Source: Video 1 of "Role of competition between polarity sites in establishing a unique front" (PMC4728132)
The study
The authors film living Saccharomyces cerevisiae, and use mathematical models, to ask how a cell sets up a front, the patch of cell cortex where the GTPase Cdc42 gathers and where a bud will grow.

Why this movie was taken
It is part of the basic description of the polarity markers, in cells without altered protein exchange. The diploid strain (DLY17110) lacks Rsr1, so inherited landmarks do not direct where polarity forms. Left column: Bem1-GFP, a scaffold protein. Right column: Cdc42-mCherrySW, an internally tagged Cdc42 that is not fully functional, expressed alongside one untagged copy. Upper and lower rows are two different cells. Cells were arrested with hydroxyurea, released and imaged at 30°C by spinning disk confocal. Frames are maximum-intensity projections with inverted contrast, so darker means more signal. The clock is h:min:s; the 20 frames run from 0 to 14 min 15 s, about 45 s apart. No scale bar is given.

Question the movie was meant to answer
Where and when do Bem1 and Cdc42 accumulate in each cell, how does the signal change over time, and do the two markers behave alike?

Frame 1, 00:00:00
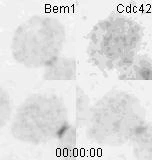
Each large cell is a yeast that appears to be finishing division from the partner beside it and has not yet chosen a new front. Cdc42 is a membrane-anchored GTPase that switches on when a GEF loads it with GTP. Other work shows that the scaffold Bem1 links this GEF (Cdc24) to PAK effectors bound to Cdc42-GTP, so active Cdc42 recruits activators of its neighbours. This positive feedback, drawing on a shared cytoplasmic pool, can gather a single cluster that directs actin, secretion and budding. Without Rsr1, bud-site landmarks cannot bias the location, so the movie tests where and when the feedback takes hold, and whether scaffold and GTPase rise together.

At this moment Bem1 sits at the junction with the partner cell, as a dense bar in the lower cell and two weak spots in the upper one. This is probably the old division site, where both proteins are known to gather around cytokinesis. Cdc42 also concentrates there in the lower cell, more diffusely; in the upper cell it is mottled throughout, probably partly on internal membranes, with no clear junction signal above that noisy background. Neither cell shows a distinct cluster elsewhere on its cortex, so new polarization has not visibly begun.

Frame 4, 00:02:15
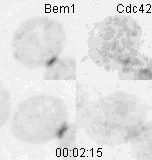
The upper cell is loading Bem1 onto the cortex where it meets its partner. Two weak spots fill into one dense bar within about 90 s and then hold, as if scaffold at the rim of a neck seen side-on spread across the closing disc, though simple recruitment to the whole interface would look similar. The speed suggests capture from the cytoplasmic pool. Because the bar stays confined to the junction, it probably reflects cytokinesis, when targeted secretion and septum building occupy the neck, rather than competition for a new front.

Cdc42 gathers there too, as a small focus that emerges from the mottling as the Bem1 bar forms, but weakly enough that I would not rank their timing.

The lower cell, probably slightly further along, keeps its Bem1 bar while its junctional Cdc42 becomes faint and diffuse. Bem1 retention therefore need not track total Cdc42 closely, although this dim, partly functional probe could hide a small pool. Neither cell shows a persistent cluster away from the junction.

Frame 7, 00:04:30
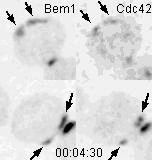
Both cells have now broken symmetry, each building two separate clusters of Bem1 and Cdc42. In the upper cell they appear within one 45 s interval, as a compact patch and a neighbouring broad arc on the cortex far from the neck. That abruptness fits positive feedback amplifying small fluctuations in more than one place, probably because no Rsr1 landmark favours a single site. The neck goes on gaining Bem1 until 3:45, then loses roughly a quarter of it as the clusters appear, but stays dense, so a loaded neck does not prevent polarization elsewhere.

In the lower cell, the Bem1 bar first weakens and spreads into streaks along the junction, with faint Cdc42 nearby. It then gives way to two patches flanking the contact. The densest cluster lies just across the contact, probably belonging to the partner polarizing on its own.

Cdc42 marks every new Bem1 cluster, supporting assembly as one complex, though this sampling cannot say which arrives first. Cytoplasmic Bem1 does not fall by more than it varies between earlier frames, so depletion of a shared pool is not visible here, though a small one could be missed. If clusters share that pool, they should compete.

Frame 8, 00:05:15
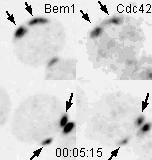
Both clusters in each cell are still recruiting Bem1, so positive feedback is amplifying two fronts at once and neither has visibly lost. In the upper cell, the compact patch and the broad arc both go from faint to dense within 45 s. Cdc42 rises at both sites too, supporting shared assembly. The patch is the more concentrated, but the two hold similar totals of each marker, so nothing yet predicts a winner.

The upper cell's neck bar goes on losing Bem1. The new clusters may be drawing scaffold from the shared pool, or the neck may simply be releasing it as cytokinesis ends; timing alone cannot separate these.

In the lower cell, Bem1 intensifies at both sites and the streak at the junction condenses into a compact spot that holds about twice the Bem1 of the other site. Cdc42 also rises at both sites, by roughly half at the outlying one, so scaffold and GTPase build up together even on the smaller cluster. Competition, if it is acting, has not yet overtaken growth, although partly saturated Bem1 could hide differences between the densest clusters.

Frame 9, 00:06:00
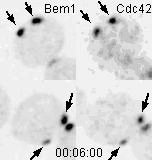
Competition now seems to be starting in both cells. In the lower cell, the cluster away from the contact loses about half its Bem1, going from dense to pale, while its Cdc42 falls only slightly, so scaffold loss and total GTPase loss need not be simultaneous. The cluster beside the partner stays dense but is not gaining: it gives up roughly a quarter of each marker as it tightens. The weaker site is therefore losing faster, rather than visibly feeding the stronger one.

In the upper cell, the two clusters are no longer matched. The broad arc pulls in to a compact patch with a dense Cdc42 focus, as expected if feedback favours the arc's centre while its edges lose protein, and keeps most of its Bem1. The neighbouring patch stays dense but loses over a third of its Bem1 and falls behind. The neck bar fades further.

The partner's cluster shrinks and its Cdc42 roughly halves. If division has separated the cytoplasms, competition with the lower cell cannot explain this. Because the winners shrink as well, negative feedback acting on every cluster is a plausible addition; a focus shift could contribute.

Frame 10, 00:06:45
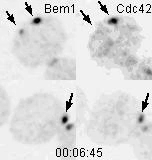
Both cells have now resolved to essentially one front. In the upper cell, the compact patch collapses within 45 s, leaving a faint Bem1 speck and no Cdc42 above the mottling, while the former arc stays dense in both markers. Having started level, and slightly denser, did not protect the loser. Its Cdc42 seems to vanish first, but the dim probe could miss a remnant. In the lower cell, the fading site is now empty of both proteins, so any lag of Cdc42 behind Bem1 was brief.

Such fast loss implies that clusters turn over continually and dissolve once recruitment falls behind release, as expected if the stronger site takes the shared pool. Yet the winners again lose Bem1 rather than gain it, by about a fifth in the upper cell and 30% in the lower, whose Cdc42 also weakens. Saturation could mask a gain in the densest core, but negative feedback may be trimming winners and losers alike while competition decides which one survives. The partner's continued fading, probably in a separate cytoplasm, fits that better than competition with this cell.

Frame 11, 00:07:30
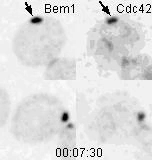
Each cell now has a single front, and the winners are expanding. The upper cell's last Bem1 speck has gone, while the surviving cluster regains about a quarter more Bem1, spreading sideways along the cortex. In the lower cell, the Bem1 patch also enlarges and Cdc42 widens with it, so scaffold and GTPase still grow as one assembly.

This gain, missing at 6:45, fits winners capturing protein released by the losers. A rebound after the decline since 5:15, as delayed negative feedback allows, would look the same, so the movie does not choose between them. Other sources are possible too: the upper cell's neck bar thins to a faint line, and cytoplasmic Bem1 could contribute. Near-saturated Bem1 means that area is a safer guide than density. Cdc42 does not darken at its densest point: in the lower cell it gains by spreading, and in the upper cell it has not measurably gained.

The partner's cluster keeps shrinking and its Cdc42 is barely detectable, showing again that scaffold can outlast visible GTPase. Neither winner has visibly produced a bud.

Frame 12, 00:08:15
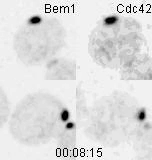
Both winning fronts are now clearly loading Cdc42, which roughly doubles in each cell within 45 s. In the upper cell the GTPase goes from a dense, uneven band to a thicker, uniformly dense patch, and in the lower cell its soft spot becomes a compact, dense focus. Bem1 rises with it, by about a quarter in the upper cell and half in the lower, mostly as a larger patch, so scaffold and GTPase still build up together; saturated Bem1 prevents comparing their proportions. With rivals gone, each front probably keeps capturing protein from cytoplasm and membranes, perhaps helped by slower exchange or by secretion.

The partner's cluster overturns my picture of steady decline: within 45 s its Bem1 returns from a small, pale spot to a dense patch, while its Cdc42 stays barely detectable. Fading is therefore not always losing, and scaffold can gather again without a visible rise in the dim GTPase probe. A dip and rebound is what positive feedback with delayed negative feedback can produce, although one cycle could also reflect a random fluctuation or a focus shift. If the partner's cytoplasm is separate, its recovery need not cost the lower cell's front, which is growing.

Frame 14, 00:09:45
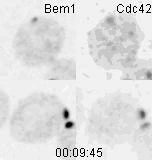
The upper cell is dismantling the front that won. Within 45 s Cdc42 falls from a dense patch to a small, weak focus while Bem1 shrinks to a compact core; by 9:45 only a Bem1 speck and a diffuse Cdc42 smudge remain. No other cluster appears on this cell's visible cortex and its neck bar is gone too. The partner, however, shows the rim of a Bem1 patch where the view cuts it off at 9:00 and 9:45, so it may be polarizing; that could be a rival only if the two cells still share cytoplasm. Delayed negative feedback fits better: in other work, phosphorylation of the GEF lowers its activity [PMC5386590], and activation of GAPs is another possibility. Focus drift is unlikely to remove one patch from a projection so selectively.

The lower cell's front is also weakening: Cdc42 fades progressively and the Bem1 patch narrows, though its core stays dense. Its partner's cluster does the opposite, enlarging slightly in Bem1 and gaining Cdc42, most of it by 9:00, so the two are out of step, as separate cytoplasms would allow. Bem1 and Cdc42 usually change in the same direction, but Cdc42 loss looks steeper in the lower cell, partly because saturated Bem1 hides early decline.

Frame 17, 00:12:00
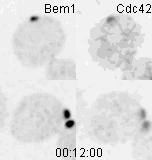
The upper cell rebuilds its front at the same site. Within 45 s of the trough, the Bem1 speck is a dense patch again and Cdc42 a dense focus, so what I called dismantling at 9:45 was a transient dip. The remnant probably seeded regrowth once inhibition eased, letting positive feedback recapture protein from the cytoplasm. That would explain why the location is kept without Rsr1. Growth, decline and regrowth with no rival visible on this cell support delayed negative feedback, though one cycle does not establish a regular oscillation. The Bem1 at the partner's cropped edge is no longer in view as the front regrows; slight movement could hide it, so I would not link the two.

The markers then diverge in degree: from 10:30 to 12:00 Cdc42 loses well over half its signal, fading to a softer focus, while Bem1 eases by only about a fifth and flattens along the cortex, so scaffold again outlasts visible GTPase.

The lower cell also dips and recovers. Its Cdc42 nearly disappears at 10:30 and partly returns by 12:00, as its narrowed Bem1 patch refills. The partner's Cdc42 also dips briefly at 10:30, then exceeds its earlier level, so the two are not simply out of step; a shared focus shift could contribute to that dip.

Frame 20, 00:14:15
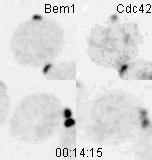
The upper cell has kept one front and may be starting to bud: its Bem1 has moved outward from just inside the round cell outline to straddle it, and by 14:15 a small Cdc42 focus lies out there with it. Both markers weaken at 12:45 and recover at 13:30; Cdc42 then falls again while Bem1 holds, so the front fluctuates without being lost.

Beside the old neck, a new cluster appears faintly in both markers at 13:30 and becomes dense by 14:15, with Cdc42 stronger than at the established front. It lies along the partner's edge, just outside the upper cell's outline, so it most likely belongs to the partner. This need not be the partner's first attempt, given the Bem1 at its cropped edge at 9:00–9:45. A second front in the upper cell or renewed neck targeting remains possible. The older front keeps its Bem1, so there is little sign of competition.

In the lower pair, both Bem1 patches stay dense and enlarge, the partner's more. Their Cdc42 weakens at its densest point at 13:30 and then strengthens again. The markers share sites and broad timing, but visible Cdc42 varies more than Bem1, which is nearly saturated in the lower pair.

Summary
Yeast chooses a front by positive feedback: in other work, Bem1 links Cdc42's GEF to effectors bound by active Cdc42, so clusters recruit more of their own components. At 0:00–2:15, Bem1 marks the neck, probably through cytokinesis, with weaker Cdc42. By 4:30 each cell has started two clusters, and both grow by 5:15. One then collapses in each cell, leaving essentially one front by 6:45 and only one by 7:30. This fits competition for a shared cytoplasmic pool, but cytoplasmic Bem1 shows no clear depletion, and the winners themselves lose Bem1 until 6:45 before growing to 8:15.

Winning is not a fixed state. The upper cell's sole front nearly dissolves by 9:45, then regrows at the same site, and the lower cell's Cdc42 nearly vanishes at 10:30 and partly returns by 12:00. Delayed negative feedback is a plausible cause. By 14:15 the upper cell's front sits on a possible early bud, a new cluster, probably the partner's, has formed beside its old neck, and the lower pair each keep a front.

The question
Bem1 and Cdc42 first share the neck, unevenly, then gather at the same new cortical sites: two per cell at 4:30–5:15, essentially one by 6:45. Both grow, lose a cluster, dip and recover together in broad outline, and both rise in the winners at 8:15. They differ in detail: visible Cdc42 fluctuates more, and Bem1 sometimes outlasts it or, in the lower partner at 8:15, returns before it is seen to rise.

The movie answers where and roughly when clearly (5:15, 6:45, 9:45, 14:15). It answers whether the markers behave alike only partly, because 45 s sampling cannot order their arrival at new sites, dense Bem1 is partly saturated, and the Cdc42 probe is dim and partly functional. Two cells show competition-like resolution but cannot establish its mechanism or frequency.

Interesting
1. A front regrows where it faded, with no rival visible on that cell (upper cell, 8:15–10:30). Single cells in companion movies of the same study (Videos 2–4) show similar Bem1 dips and returns, one after vanishing completely, so this is not peculiar to the Cdc42-probe strain. A Bem1 remnant may preserve the site while negative feedback eases; inhibitory GEF phosphorylation is one proposed route [PMC5386590]. The partner's cropped edge carries Bem1 during the dip (9:00–9:45), so an unseen link cannot be excluded. I am confident of the dip, less so of the cause. Test: image faster with the whole pair in view, quantify many cells, and block candidate feedback phosphorylation of the GEF.

2. The upper cell's compact cluster loses to the broad arc although the two hold similar totals of both markers at 5:15; the arc leads in Bem1 only at 6:00. In the lower cell the winner already has about twice the loser's Bem1. A large lead may decide the outcome, while near-equal clusters may be separated by noise. Confidence is low, from two cases and partly saturated signal. Test: measure integrated, unsaturated Bem1 in many competing pairs, or bias one cluster by optogenetic GEF recruitment.

3. Several fronts form close to the old neck despite absent Rsr1: the lower cell's winner, its partner's and the late cluster at 14:15. Leftover neck Bem1 may seed the lower pair's clusters, or this may be chance; it is an unlikely seed for the late one, because the upper neck had lost visible Bem1 by 9:00. Confidence is low, and cell ownership needs a membrane marker. Test: map positions against random placement and deplete Bem1 around cytokinesis.

